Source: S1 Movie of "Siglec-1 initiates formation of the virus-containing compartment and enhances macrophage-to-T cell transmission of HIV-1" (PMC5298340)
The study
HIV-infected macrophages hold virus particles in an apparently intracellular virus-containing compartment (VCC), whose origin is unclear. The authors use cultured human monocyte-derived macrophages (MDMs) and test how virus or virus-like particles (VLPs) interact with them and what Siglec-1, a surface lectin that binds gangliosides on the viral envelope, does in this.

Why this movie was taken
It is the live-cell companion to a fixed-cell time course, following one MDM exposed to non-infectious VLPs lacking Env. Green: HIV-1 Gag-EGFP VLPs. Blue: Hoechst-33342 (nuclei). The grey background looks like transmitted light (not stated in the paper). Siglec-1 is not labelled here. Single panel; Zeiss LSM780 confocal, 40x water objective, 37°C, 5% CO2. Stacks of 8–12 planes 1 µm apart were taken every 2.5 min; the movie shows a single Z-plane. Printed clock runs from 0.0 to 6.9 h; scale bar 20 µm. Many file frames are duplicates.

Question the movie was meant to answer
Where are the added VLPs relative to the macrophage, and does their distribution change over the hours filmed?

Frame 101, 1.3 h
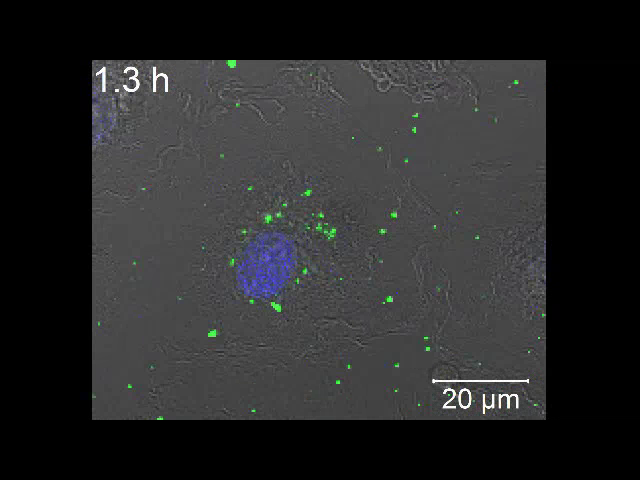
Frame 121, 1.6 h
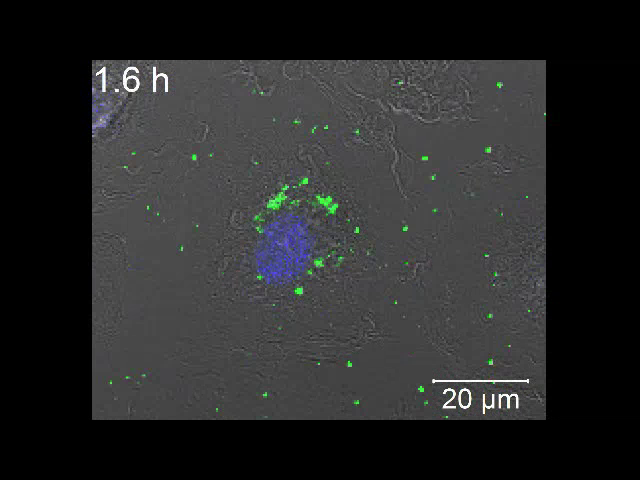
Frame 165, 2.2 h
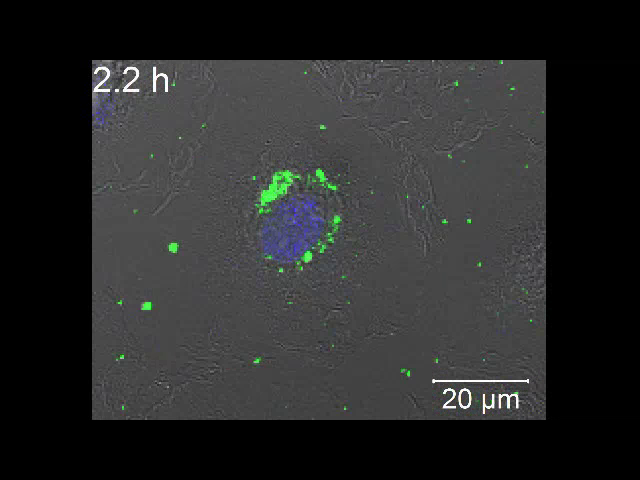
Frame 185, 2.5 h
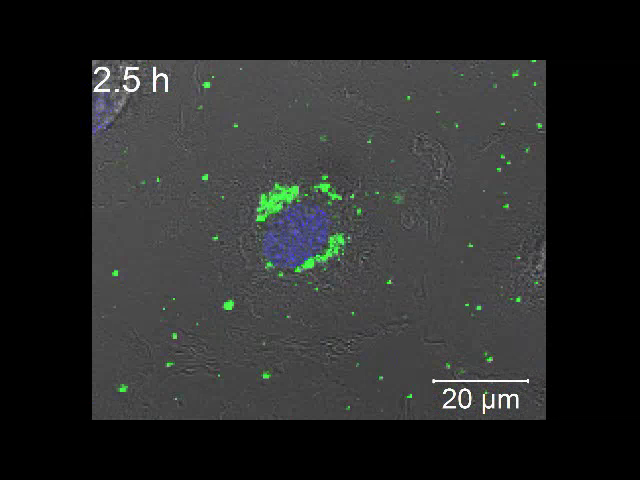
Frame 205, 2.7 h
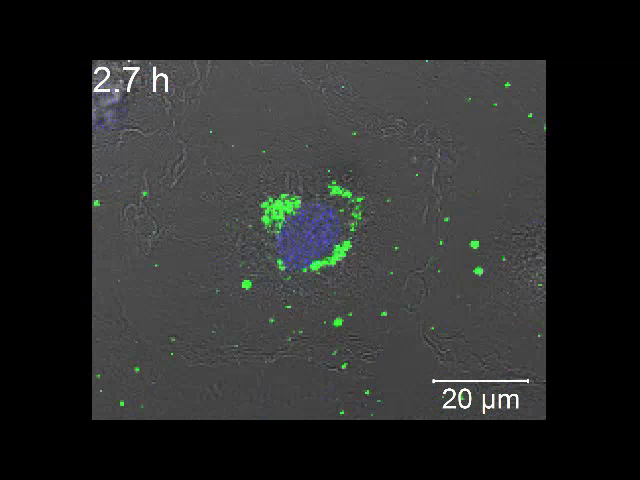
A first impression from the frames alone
Slow inward conveyor whose speed does not fall with cargo size. Seen and tracked in the notes: a small Gag-EGFP spot moves inward at about 0.3 µm per minute and much larger clumps at about 0.3-0.8 µm per minute, stepwise and toward the nucleus. The larger clumps are no slower than the small spot. Inference: cargo of different size moving at similar slow speed suits particles carried on a moving sheet of membrane and cortex better than individually motored vesicles. The rate is below the 1-5 µm per minute reported along protrusions of other cells (PMC2518865). Tubules drawn from the surface (PMC11925468) and macropinosomes remain possible. Few tracks, so size independence is only suggested.

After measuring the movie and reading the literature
Viral particles creep inward slowly in one macrophage
In one filmed human macrophage, harmless HIV-like particles crept toward the nucleus at roughly 0.1–0.6 micrometres per minute with no detectable dependence on spot size, but only five large clumps could be followed and the film cannot show what carries them.

The deciding tests could not be run: actin is not labelled, nothing is inhibited, and one plane every 2.5 min cannot show fast runs. The cause therefore remains untested. What follows concerns one macrophage, with a weak repeat of the motion in two more.

The first reader saw virus-like particles creeping toward the nucleus, large clumps no slower than a small spot, and inferred a moving sheet of membrane and cortex. The motion is real. In the thin cytoplasm 45 of 52 tracks had inward slopes; 34 of 52 were clearly directed inward and 1 of 52 outward, against 0–2 in time-shuffled images. Wider linking weakens this contrast. Median speed was 0.17 µm/min for all tracks and 0.23 for directed ones. Tracks come from several sides, so drift does not explain them. In the second movie inward tracks outnumber outward ones 7 to 3 and 11 to 4.

The size claim is only suggested. Area and speed are uncorrelated (rho -0.02, 52 tracks; -0.04, 34 directed). The interval on the slope excludes speed falling as one over diameter, but not a milder fall. Against it, medians over all tracks drop from 0.19 to 0.12 µm/min from small to large, the second movie gives rho -0.36 and -0.50 (neither significant), and only five large directed tracks exist. The two named clumps averaged about 0.3 µm/min, while several smaller spots reached 0.4–0.6. Position mattered more: 0.39 µm/min at 18–20 µm from the nuclear centre, 0.08 at 10–12, though only 0.15 beyond 20.

A flowing surface fits the slow, mostly one-way motion, but two indirect tests failed to support it. Neighbours' step fluctuations are largely explained by whole-cell movement, and the transmitted-light image gave no inward flow, without a positive control. Nor is size independence specific: macrophage phagosomes of three sizes had similar instantaneous speeds, and larger ones higher effective speed. Inward CLIC/GEEC tubules, shown in fixed cells of the same system, are a strong rival and the nearest known result.

The source paper states rapid centripetal movement. Fig 2, Fig 10 and S5 Fig show no speeds; Figs 1 and 3 were not opened. What remains as new is a modest measurement of speed, and of its fall with distance, in one cell.

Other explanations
1. CLIC/GEEC membrane tubules moving inward (about 30%). For: same type of macrophage and VLP assay; VLPs and Siglec-1 along CD98 tubules at 30 min, perinuclear by 2–6 h; 7-KC leaves VLPs at the surface (PMC11925468). Source text mentions narrow tubules. Against: fixed cells, no speeds; no tubules resolved here. It can coexist with flow.

2. Motor-driven endosomes, macropinosomes or phagosomes (about 25%). For: in macrophages, phagosome instantaneous speeds were similar across three sizes and effective speed was higher for larger ones (2.3 µm/min for 3 µm, 1.2 for 2 µm), dynein mattering more for large cargo (PMC5719076); Rab10 tubules move centripetally on microtubules in RAW264 macrophages (PMC8203412). Some tracks here pause and S2 has outward tracks. Against: main-movie speeds are several times lower and reversals few; fast runs are not testable at 2.5 min.

3. Artefact (about 5% for the motion). Shuffles give 0–2 tracks against 34 at 2 µm linking, and tracks approach from several sides. For the size claim the risk is larger: saturation, focus and only 8 tracks of >=30 px could hide a mild dependence.

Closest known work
Nearest: PMC11925468 (opened). Same kind of cells and VLPs; Siglec-1-bound VLPs move centripetally with CD98 tubules. Differs: fixed time points, no speed against size in passages read.
PMC5298340 (opened): source; same movie, inward movement stated.
PMC2518865 (opened): HPV-16 on actin protrusions, 2.2±0.8 µm/min, same speed for all particles on one protrusion, blebbistatin sensitive; other virus, cell and structure, about ten times faster.
PMC2777510 (opened): review of virus drift on actin flow.
PMC10238861 (opened): cortical-flow coupling of PAR-3 independent of oligomer size, in C. elegans.
PMC5719076 (opened): phagosome transport in macrophages, similar instantaneous speed across sizes; undercuts the inference to a sheet.
PMC8203412 (opened): Rab10 tubules on microtubules.
PMC11757119 (opened): live VLP compartment formation in dendritic cells; no particle speed in passages read.
PMC10065798 (opened): actin and Siglec-1 nanoclusters in dendritic cells.
PMC5299216 (abstract only): bead carried by lamellipodial actin.
Left as new: a speed estimate, its fall with distance, and an undetected size effect, in one macrophage.

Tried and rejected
Neighbour coherence: scalar r=0.39 within 8 µm, but vector coherence mostly lost after subtracting nuclear motion.
Transmitted-light cross-correlation: no inward flow found, no positive control.
Transmitted-light kymographs: green tracks clear, no matching grey streaks.
Neighbour nucleus as drift reference: segmentation failed.
Wider linking to look for fast runs: shuffled data give 3–16 tracks at 4–5 µm; not testable.
Size independence as proof of a sheet: rejected.
Lab-frame path speeds: not used for comparing clumps and small spots, because jitter and cell movement inflate them.

